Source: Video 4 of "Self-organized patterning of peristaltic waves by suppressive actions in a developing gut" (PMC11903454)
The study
The authors film contractions of the caecum, a paired side tube of the gut, dissected from chicken embryos and kept in culture, and ask how the sites where peristaltic waves start become positioned.

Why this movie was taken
A contraction can be spontaneous or forced by a wave arriving from a neighbouring region. To mimic a forced one, an isolated piece of embryonic day 12 caecum (region proximal-2, P2) sits in a 3D-printed holder and is tapped by a 0.10 mm tungsten wire on a piezo actuator, aimed at 40 s after a spontaneous contraction. No genetic change or fluorescent marker is described for this test. Top: the filmed fragment. Bottom: a drawn timeline with blue bars (Spont, spontaneous), green bars (Induced, by tapping), 40 (s), and τ, the spontaneous-to-spontaneous interval; a black triangle appears to mark the current time. Frame interval for this movie and scale are not given.

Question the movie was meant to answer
Does an induced contraction affect the timing of the next spontaneous contraction, or not?

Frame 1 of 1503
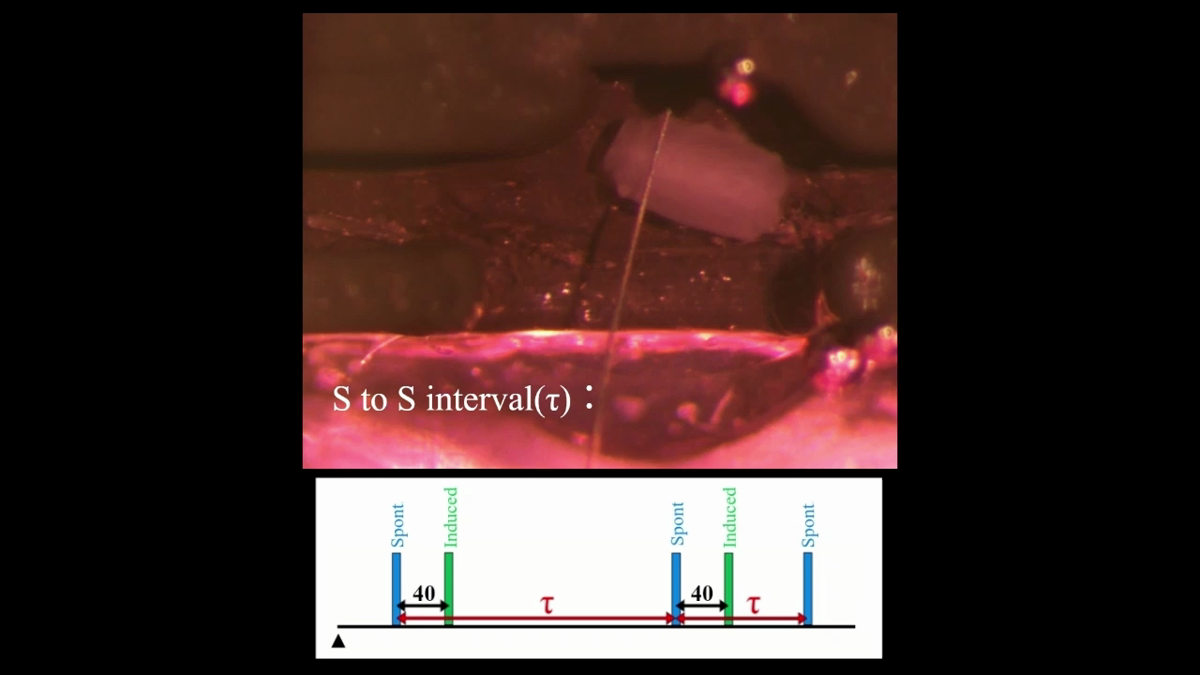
The caecal fragment is a short length of embryonic gut tube, an epithelial lining wrapped in mesenchyme and young smooth muscle, cut off from its neighbours so that no wave can reach it from outside. Any contraction that starts without a tap must therefore arise within the piece. In embryonic chick gut generally, such contractions involve calcium rises that spread between electrically coupled cells and shorten the circular muscle. Smooth muscle can generate this activity itself, and interstitial cells of Cajal probably contribute as they mature, but none of these cell types can be distinguished here.

The wire supplies the missing neighbour: a brief poke probably opens stretch-sensitive channels and triggers a contraction as an arriving wave might. The test is whether that forced contraction resets the internal rhythm, so the next spontaneous one comes about a full cycle after the tap, or leaves the clock running on its original schedule. The timeline draws two unequal τ intervals, so τ may vary even with the same 40 s delay.

For now the fragment appears to be at rest between contractions: it lies as a pale, blunt cylinder with no obvious constriction, the wire crosses it near one end, and the time marker sits before the first spontaneous bar. A single frame cannot rule out slight muscle tone.

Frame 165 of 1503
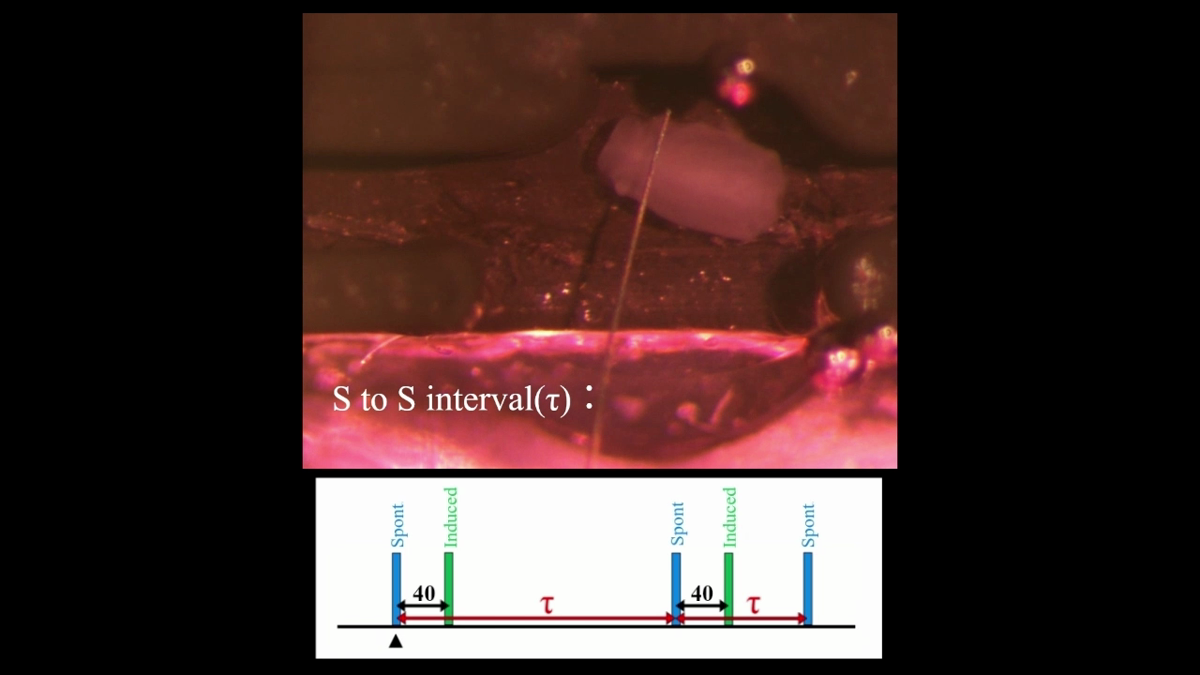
The fragment first finishes settling and then starts its first spontaneous contraction. Over the first 40 s or so the end far from the wire draws in by a few per cent of the tube's length, fast at first and then ever more slowly, while the surroundings do not shift. That decelerating course fits muscle and elastic tissue recovering from an earlier contraction better than drift, so the piece had probably contracted shortly before filming began. Then, just before the marker reaches the first spontaneous bar, the cut end nearest the wire pushes outward while the far end stays almost put. The wire holds its position, so nothing suggests a tap.

As it pushes out, the end near the wire also narrows by about 5%. This is what circular muscle does as it begins to shorten: it tightens around nearly incompressible tissue, which has to go lengthwise. Simple sliding of the piece would not narrow it. The middle and the far part keep their width, so the contraction begins locally.

The P2 piece has therefore started this contraction without neighbours, and its onset starts the 40 s countdown to the tap.

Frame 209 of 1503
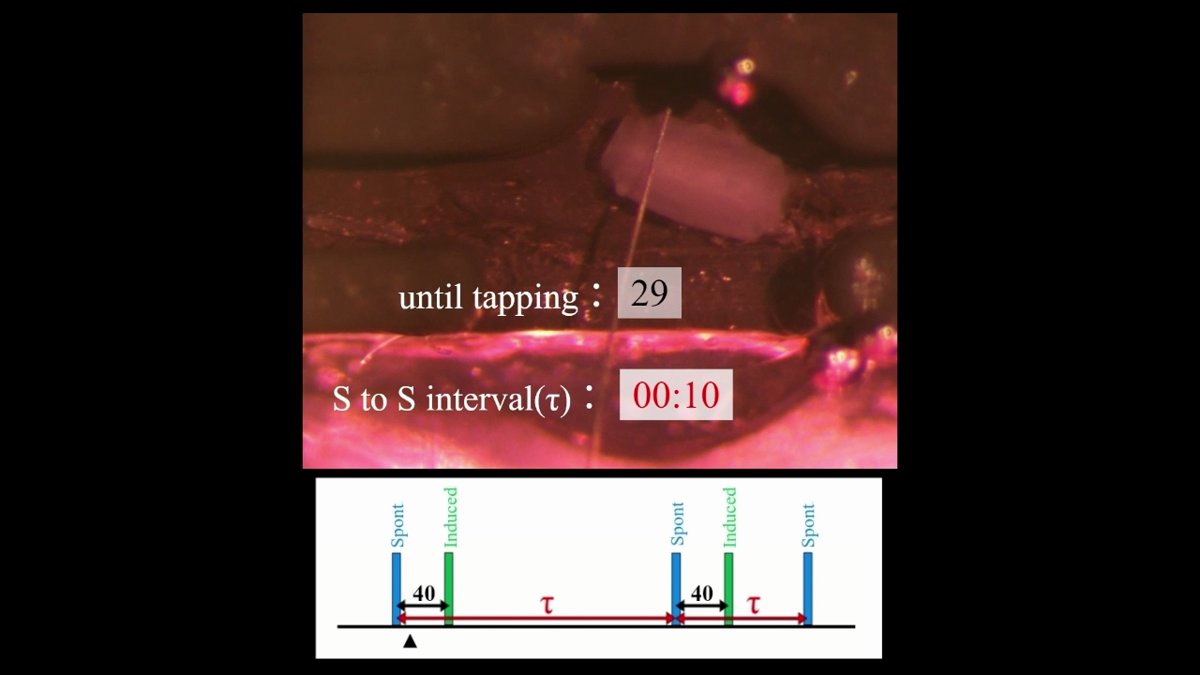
The P2 fragment has made a complete, travelling spontaneous contraction, with the wire still and the tap now 29 s away. A shallow ring of constriction, darker than the tissue around it, runs from the end near the wire to the far end: it narrows the near part by about 7% at 1 s, the middle by about 8% near 3 s and the far part by about 8% at 6 s. Earlier work on embryonic chick gut likewise saw shallow waves as travelling dark lines (PMC5319669). This is a small peristaltic wave, as expected when activity spreads through coupled circular muscle.

The tube lengthens as the ring passes, by about 14% at 5 s. The far end is first drawn in slightly at about 2 s and then pushed out from about 3.5 s, when the ring approaches it. So the near-then-far order of the ends follows the muscle wave.

By 10 s the near end has mostly drawn back, while the far end keeps well over half of its extension, so relaxation follows the wave. Underneath, smooth muscle cells are presumably clearing calcium and dephosphorylating myosin.

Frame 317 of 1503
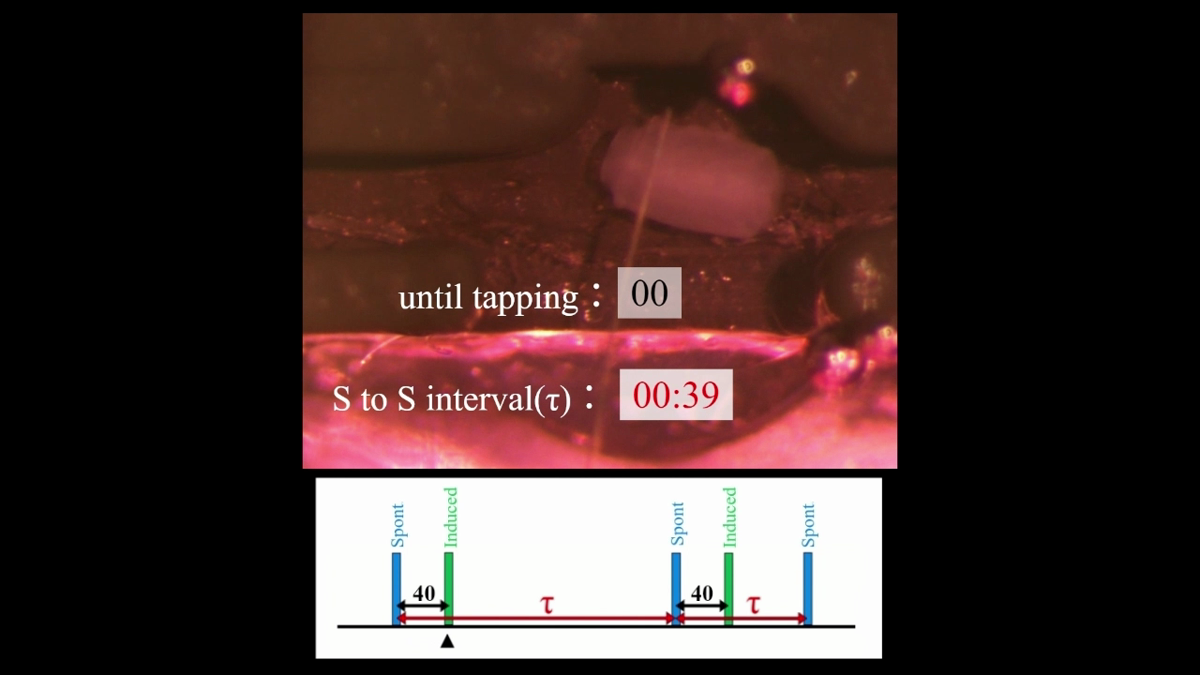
The P2 fragment keeps relaxing for nearly 30 s after its spontaneous contraction, then meets the wire's tap. Through the wait the far end creeps back by about half of the distance it had been pushed out and the tube shortens by about 4%, ever more slowly. No second contraction interrupts the countdown. Such a slow tail probably combines fading muscle tone with elastic recoil of the mesenchyme and epithelium. Calcium stores and ion channels are probably recovering too, but excitability cannot be read from shape alone.

At 39 s, with the countdown at zero, the wire turns faint and blurred where it crosses the tissue, which fits the piezo actuator driving it. At the same moment the tissue around the wire widens by about 4% and the far end is abruptly drawn in. A widening is the opposite of circular contraction, so this is most likely passive: the wire flattens or tilts the piece. Underneath, the deformation could be opening stretch-sensitive channels and letting in calcium, which would spread through coupled muscle cells. An active response would have to show narrowing that outlasts the tap.

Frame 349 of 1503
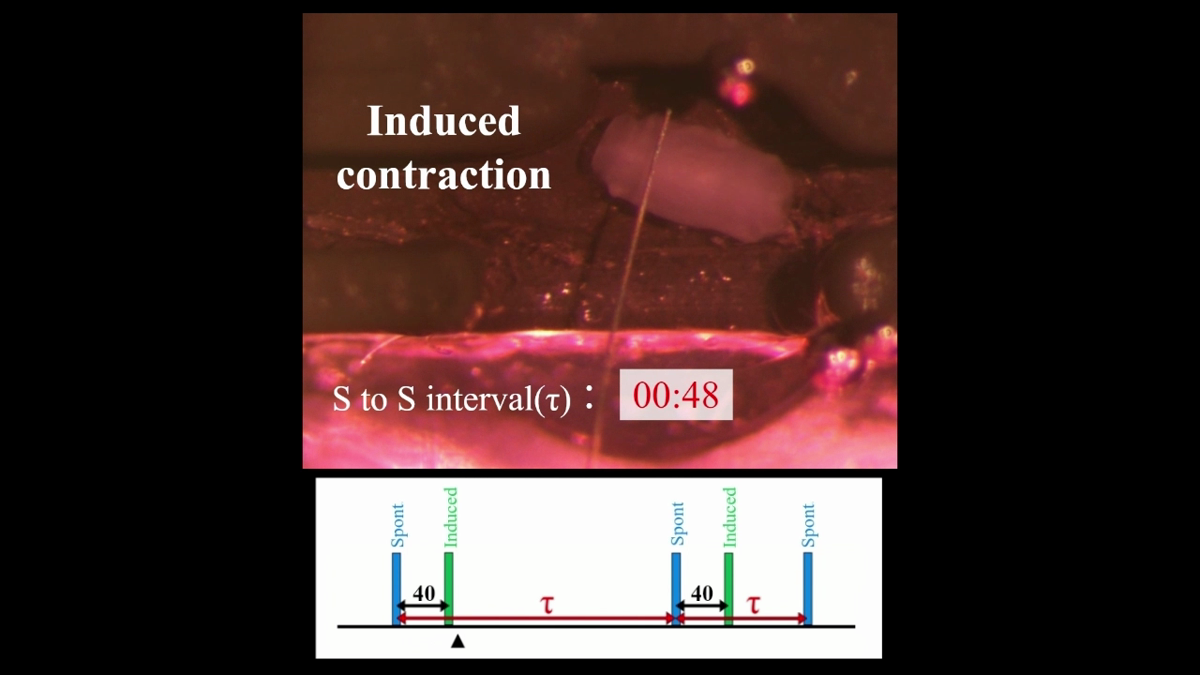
The tap has triggered a contraction that travels along the P2 fragment like the spontaneous one. The wire is sharp again at 41 s, yet the tissue beside it stays widened and the far end drawn in until about 42 s, so this shape was imposed by the poke and outlasts it briefly. The end near the wire then starts to push out at 42-43 s, about 3 s after the wire first touched. A shallow ring narrows the near and middle parts by about 7% at 45-46 s and the far part by 48 s, when the far end is still being pushed out. The tube is then about 13% longer than before the tap, and the tapping label has already gone. Travelling narrowing and lengthening cannot be passive denting.

The delay fits stretch-evoked calcium entry, recruitment of coupled smooth muscle and slow myosin activation, but calcium is not imaged. The ring takes the same near-to-far path as the spontaneous wave, so the path alone cannot show that activity began at the wire. The tissue can therefore contract again about 40 s after its spontaneous contraction.

The authors' τ clock keeps running; whether the internal rhythm was reset is still unknown.

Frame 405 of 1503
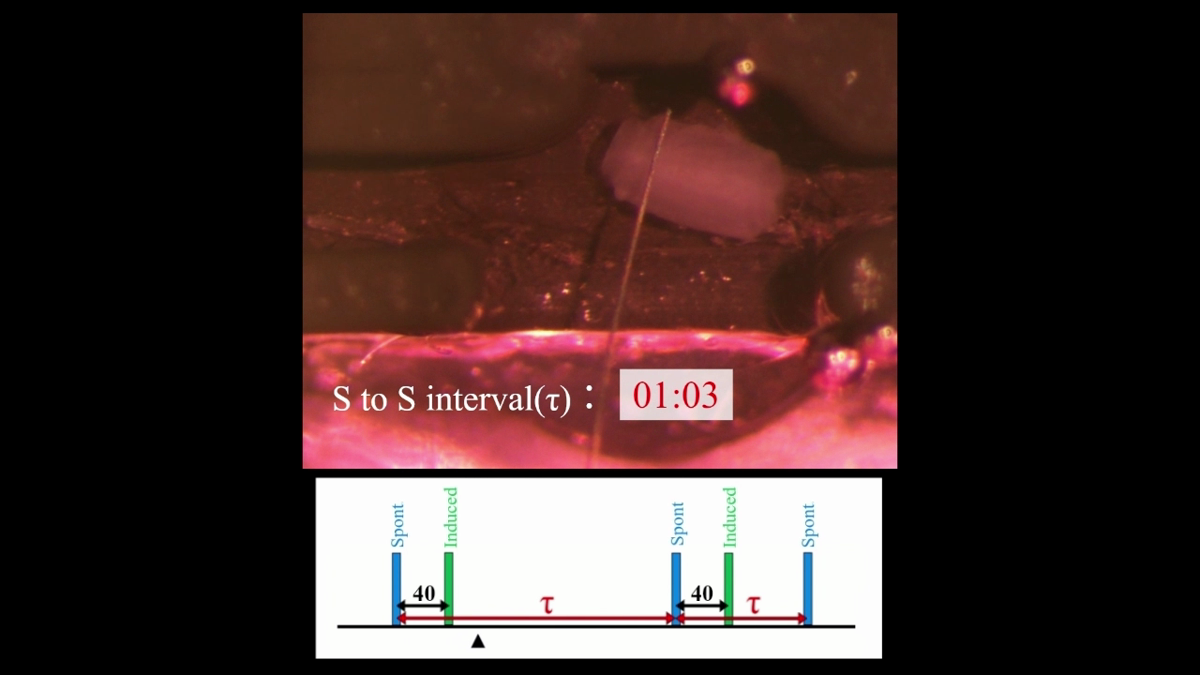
The P2 fragment is relaxing from its induced contraction. The end near the wire starts drawing back first, by about 50 s, while the far end is still extended; the far end follows by about 53 s. Most of the recoil is over within about five seconds, then the piece settles slowly into a shorter, fuller, blunter cylinder by 63 s. Relaxation thus seems to follow the same near-to-far order as the lengthening, as expected if each stretch of muscle lets go in the order it was activated, though the shifts are small.

The recovery strengthens the case for an active, reversible contraction rather than tissue displaced by the poke. Smooth muscle cells are presumably pumping calcium out or back into stores and dephosphorylating myosin, while elastic mesenchyme and epithelium help restore the shape.

No further contraction appears. Only about 23 s have passed since the tap, too early to distinguish a reset rhythm from an unchanged one.

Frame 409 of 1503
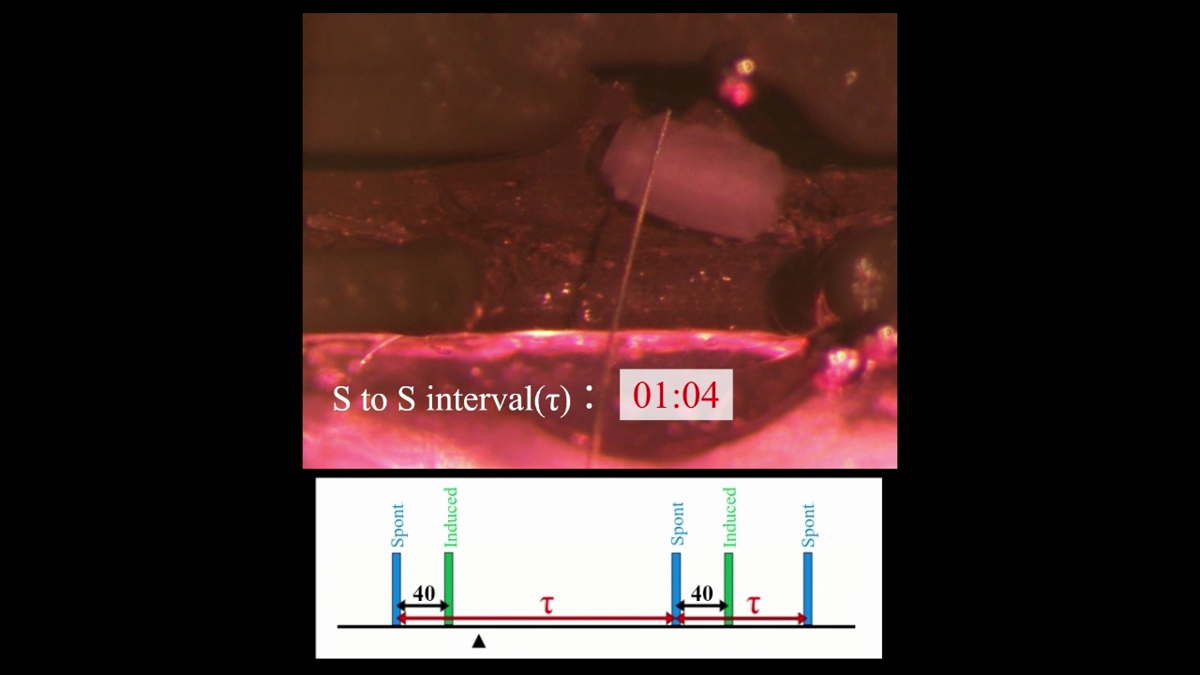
The P2 fragment shows no visible change between 63 and 64 s: its outline holds and the wire is still. One second is too short to tell whether the slow settling after the induced contraction has finished, and the tube is still slightly longer than just before the tap, so some tone or elastic recovery probably remains. Underneath, pacemaking cells, whether smooth muscle or interstitial cells, could be recovering from the tap or already building toward the next spontaneous contraction, and shape cannot tell these apart.

The marker's position matches the running clock against the 40 s spacing, so the timeline seems drawn to scale. If so, the next spontaneous contraction should come roughly 210 s after the first, or about 170 s after the tap, leaving a long silence ahead. The tissue has not yet shown this, and without this piece's untapped interval for comparison, a long wait alone would not prove a reset.

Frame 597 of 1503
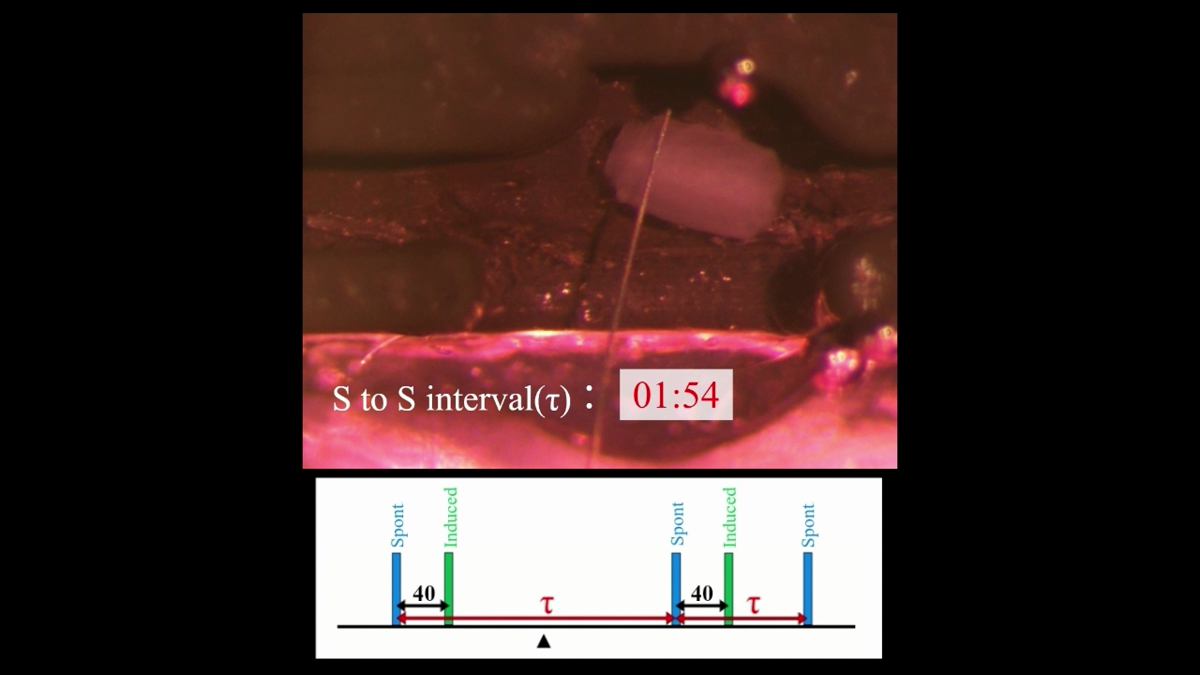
The P2 fragment makes no contraction from 64 to 114 s and is not tapped, but it is still relaxing. Both cut ends draw in slowly and the tube shortens by about 4% in all, most of it before about 100 s, while the surroundings stay fixed. So this is slow recovery after the induced contraction, not drift, and tone or elastic recoil takes about a minute to run out. Followed in steps of less than a second, the length never jumps by more than a small fraction of what the induced contraction produced, so a brief twitch of that kind has not been missed.

The tissue is now about 74 s past the tap. Drawn to scale, the timeline's second interval is only about 100 s, with its last spontaneous contraction about 60 s after a tap. This first silence has already outlasted both, so a tap at the same delay does not seem to set a fixed wait in this piece. That weakens a simple reset to a constant period, though a reset of a variable rhythm remains possible. Pacemaking cells may still be slowly building toward threshold, but the outline cannot show this.

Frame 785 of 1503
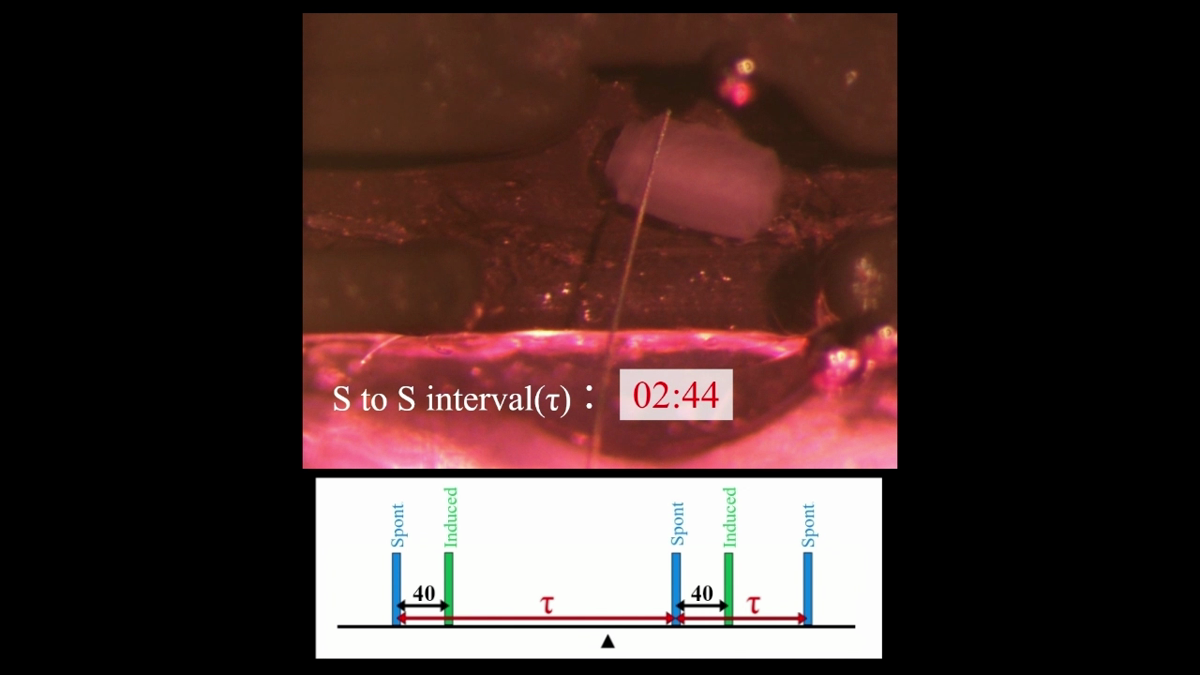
The P2 fragment stays mechanically quiet from 114 to 164 s: the wire is still and the tube shortens by only about 1% more, mainly at the end near the wire, which fits a relaxation that is running out rather than continuing drift.

The muscle could contract when poked at 40 s, so failure of the contractile machinery probably does not explain this long silence. More likely no cell group inside the piece has yet reached the threshold to start a calcium wave that spreads through the coupled muscle. Pacemaking cells may be depolarising slowly, or firing weakly without recruiting their neighbours; neither would show in the outline, and excitability has not been retested since the tap.

The silence since the tap, now about 124 s, exceeds the whole second τ as drawn. The tap may have delayed the rhythm, but a naturally irregular rhythm could produce the same wait. The timeline puts the next spontaneous contraction about 50 s ahead.

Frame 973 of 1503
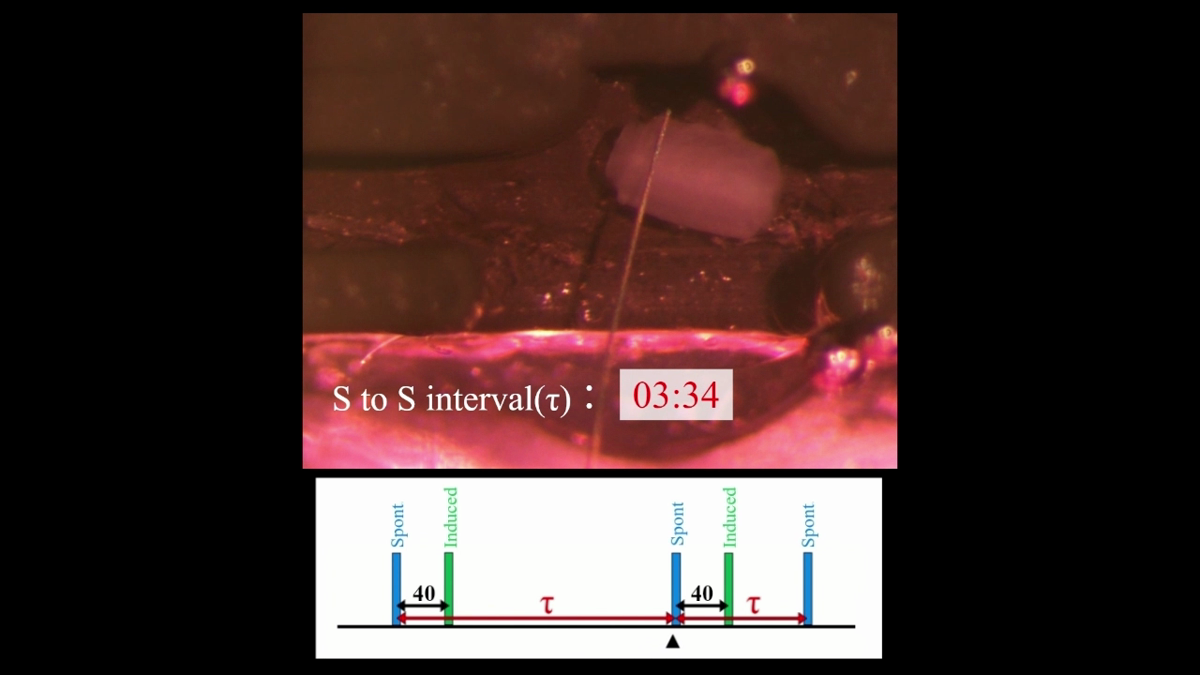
The P2 fragment stays mechanically quiet from 164 to 214 s: both cut ends hold their positions, the slow shortening has ended and the wire is still. The marker has only just reached the second spontaneous bar and no lengthening is visible yet, so the piece is at the brink of its next contraction rather than clearly in it.

The muscle shows no gradual tightening as that moment nears: followed in steps of less than a second, neither the length nor the width of the tube changes up to the end of this interval. This fits a threshold process: pacemaking activity probably builds locally, without visible shortening, until it recruits enough coupled smooth muscle to squeeze the tube. A slow electrical or calcium build-up would not show here.

If the contraction follows at once, the first τ will be about 215 s, with roughly 175 s since the tap. The induced contraction will then have brought no early follow-up, but this single interval cannot separate a tap-delayed rhythm from a naturally long cycle.

